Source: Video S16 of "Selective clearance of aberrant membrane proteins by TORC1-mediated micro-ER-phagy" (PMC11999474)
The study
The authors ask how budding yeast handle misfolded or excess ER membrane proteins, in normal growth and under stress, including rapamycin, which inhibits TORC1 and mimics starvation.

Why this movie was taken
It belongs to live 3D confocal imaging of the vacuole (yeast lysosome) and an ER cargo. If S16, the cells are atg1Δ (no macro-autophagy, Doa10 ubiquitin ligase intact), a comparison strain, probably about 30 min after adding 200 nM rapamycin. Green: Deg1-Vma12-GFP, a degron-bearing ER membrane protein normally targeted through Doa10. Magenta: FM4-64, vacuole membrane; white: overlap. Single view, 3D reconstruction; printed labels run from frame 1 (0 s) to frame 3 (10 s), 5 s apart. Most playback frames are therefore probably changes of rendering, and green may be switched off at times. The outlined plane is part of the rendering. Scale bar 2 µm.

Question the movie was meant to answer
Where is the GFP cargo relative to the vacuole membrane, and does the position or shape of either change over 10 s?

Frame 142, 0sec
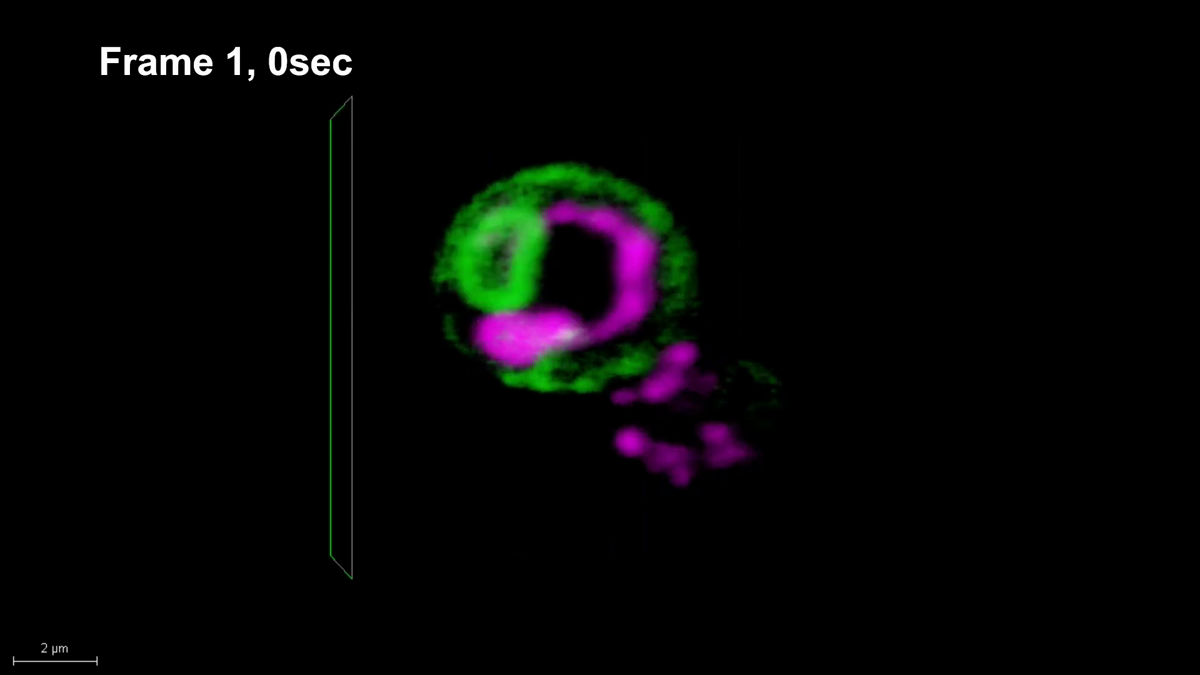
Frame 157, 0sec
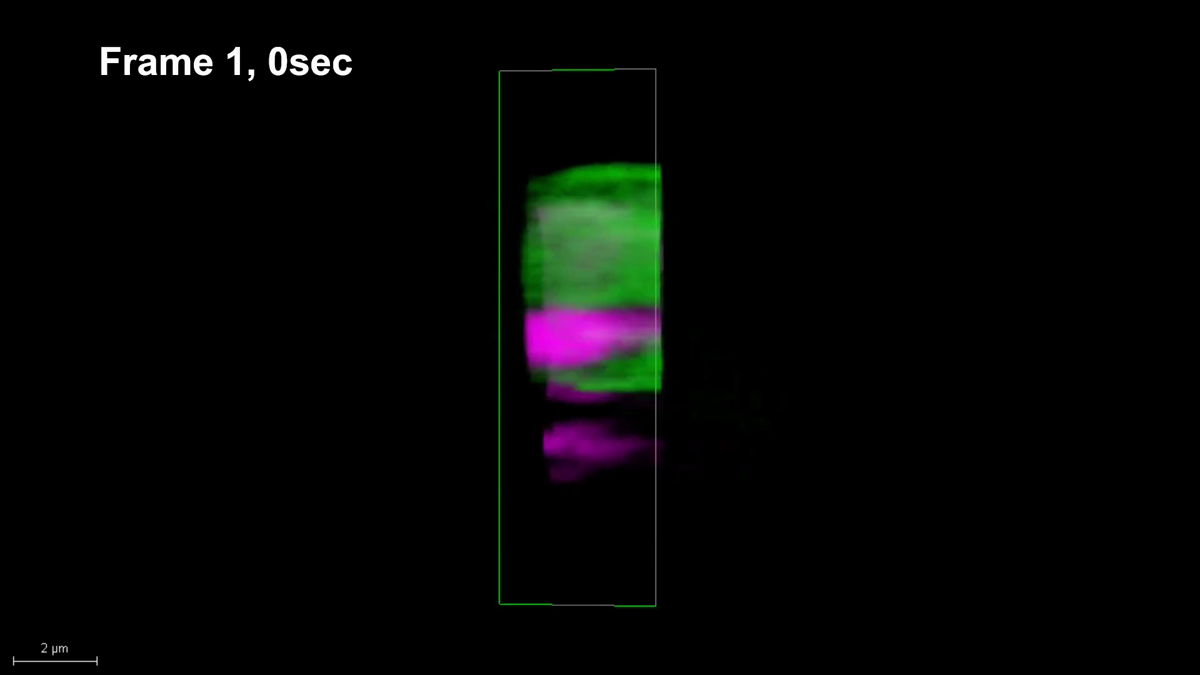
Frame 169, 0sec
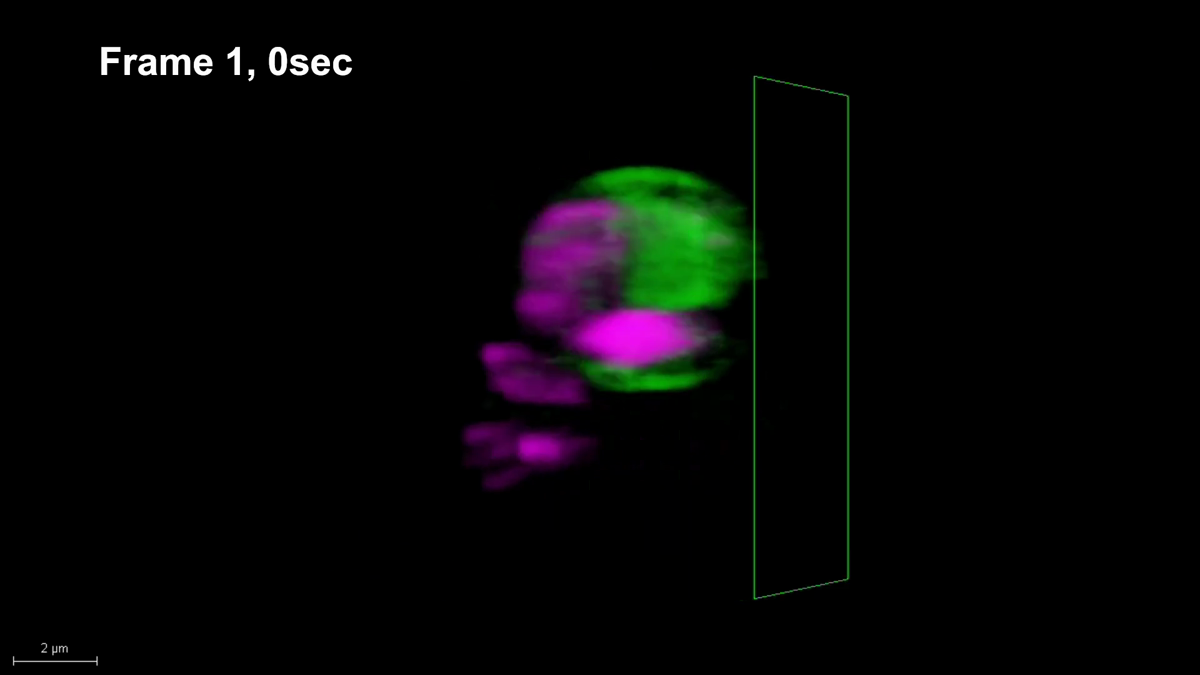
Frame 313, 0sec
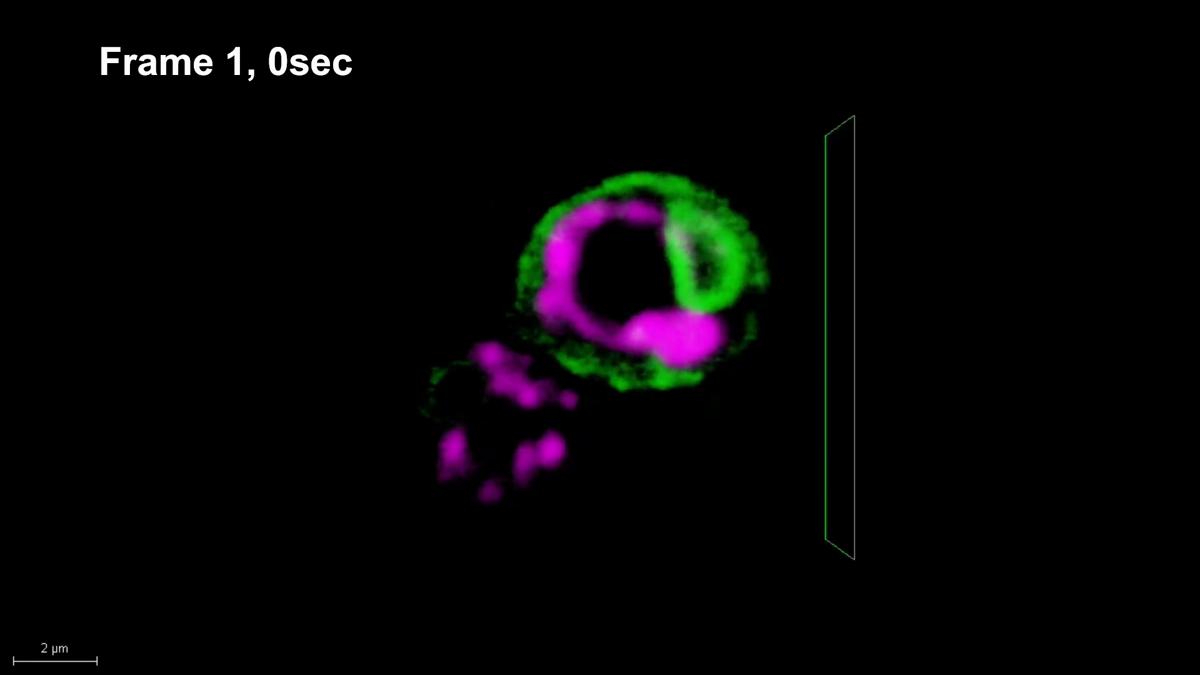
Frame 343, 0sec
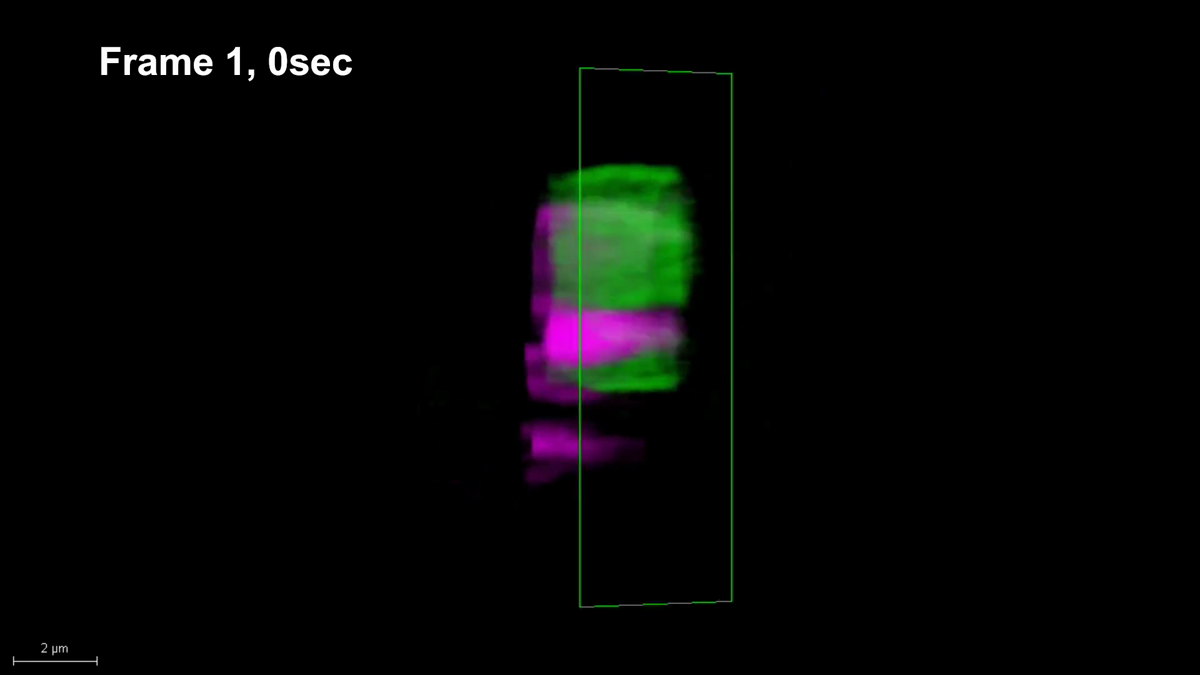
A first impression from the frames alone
The lobe divides into a large body and a small bulge, with the waist beside the persistent cargo spot. Seen: in matched GFP-free views the lobe is one tapering mass at 0 s (frame 65), a round body plus bulge at 5 s (frame 451), and has a deeper notch at 10 s (frames 804, 836). Deg1-Vma12-GFP stays at the bulge. Inference: vacuolar membrane may be constricting around or beside ER, or a docked endosome may be partly separating from the vacuole. The nearness of waist and cargo may mean the cargo marks the site of remodelling. Three time points and a possible depth shift limit certainty; neither scission nor uptake is seen.

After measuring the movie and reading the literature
Swollen compartment beside vacuole briefly pinches, then rejoins
In one yeast cell lacking an ESCRT protein, a swollen dye-filled body beside the vacuole appears to narrow into two lobes for about half a minute and then looks whole again, while a green cargo dot shifts from one side of the smaller lobe to the other instead of marking a fixed cutting site.

The tests that would settle this, depth registration of raw stacks and a marker separating endosome from vacuole, cannot be run on rendered movies. The claim therefore rests on one sustained event in one cell.

Yeast lacking ESCRT-0 (Vps27) hold membrane proteins in an oversized 'class E' endosome beside the vacuole, with or without rapamycin (PMC7542719). That is the likely setting. The clip was thought to be Video S16, an atg1Δ control, but the cell, bud and three time points match Fig 4C, Video S8: doa10Δ vps27Δ, 30 min rapamycin. The bright lobe is thus more likely a class E body than vacuole membrane bending round ER; this is inferred.

The reported change is present. The waist deepens from 0.01 to 0.07 to 0.11-0.13 in front views over 10 s, more weakly in back views (to 0.06), and solidity falls in both. A slight notch was already there at 0 s. Alone, these depths would not convince: 17 of 18 time points of another mutant cell fluctuate between 0 and 0.28.

The longer film of the same cell, Video S7, decides the outcome. The waist peaks at 0.60 at 15 s, is 0.36 at 30 s and gone at 40-60 s. The lobe does not end divided. The cargo dot does not mark the waist: it lies on the bulge for 10 s, beside the waist at 15-20 s, and about 0.8 µm away past the bulge at 25 s, while the waist remains.

In 1 other doa10Δ vps27Δ cell, without rapamycin (S5), the lower lobe splits at 1 of 18 time points (0.53 at 30 s) with hardly any GFP nearby. If comparable, rapamycin and cargo contact are not required. None of 3 viewed cells of ESCRT-competent strains shows such a lobe.

So the observation stands; the endosome reading is plausible, the cargo-marked remodelling reading is not supported. Fission and fusion of vacuole-attached endosomes is already reported in yeast (PMC7338053). The authors print the frames (Fig 4C, S2D) but do not discuss the lobe; their 'static' concerns the vacuole membrane.

Against my reading: lobe extent in side views falls about 13% between 0 and 5 s, 0.5 µm sections are insufficient in z by the group's own protocol, and the column-sum measure sees nothing in the first 10 s. Rolling in depth remains about 30% likely. Whether membranes part and fuse, and why, is untested.

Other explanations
1. Two touching bodies or one folded body rolling or shifting in depth, no remodelling. For: coarse z, truncated slab, S7 projection mode unknown, lobe extent in side views down about 13% between 0 and 5 s, the S5 split lasts one time point. Against: rise and decay over several consecutive time points, front/back agreement, small xy shifts. About 30%; not excluded.
2. Vacuolar membrane constricting around ER cargo. Against: ESCRT-defective strain, GFP never fills the lumen, the waist is lost, the spot leaves it, 1 cargo-poor split in S5. For: spot lies near the waist at 15-20 s. About 5%.
3. Cargo-marked remodelling or scission site. Against: spot on bulge 0-10 s, near waist 15-20 s, past bulge from 25 s (1 spot, 1 cell). About 3%.
4. Display saturation or playback artefact. Against: almost no clipped pixels, trend repeats across renderings. About 2%.

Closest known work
Nearest: PMC7338053 (opened, passages): prevacuolar endosomes typically attached to the vacuole, long-lived, undergo fission and homotypic fusion (citing Day et al. 2018, not opened) and deliver cargo by apparent kiss-and-run. Same: reversible division/joining beside the vacuole. Differs: marked discrete endosomes; ESCRT mutants not described in the passages read.
PMC7542719 (opened, passages): vps27Δ and other ESCRT mutants hold Vph1-GFP in a perivacuolar class E compartment, with and without rapamycin. Same: mutation and location. Differs: no seconds-scale shape change in the passages read.
PMC12365329 (opened, passages): same group's protocol; says 0.5 µm steps are not enough z resolution for the double-laser method.
PMC4163648 (not opened, abstract opening only): micro-ER-phagy of ER whorls by vacuole invagination; a different event.
Left as new: the time course of one such lobe in one vps27Δ cell, and the spot's passage along it.

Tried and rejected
First automatic GFP-spot pick (brightest pixel) jumped to ER and was replaced by difference-of-Gaussians tracking. First mirrored-view waist values (0 at frames 643, 997) searched the wrong side; repeated with flipped images. First S5 waist search measured the gap to a separate blob; replaced by one confined to the lobe. Angular kymographs of the ring were contaminated by the printed arrowhead and asterisk and not used as a random-site test. Side-view lobe extents depend strongly on angle; they do not settle a depth shift, but they do allow one and are listed as evidence against. A test of waists at cargo versus random sites was not possible with two usable cells.

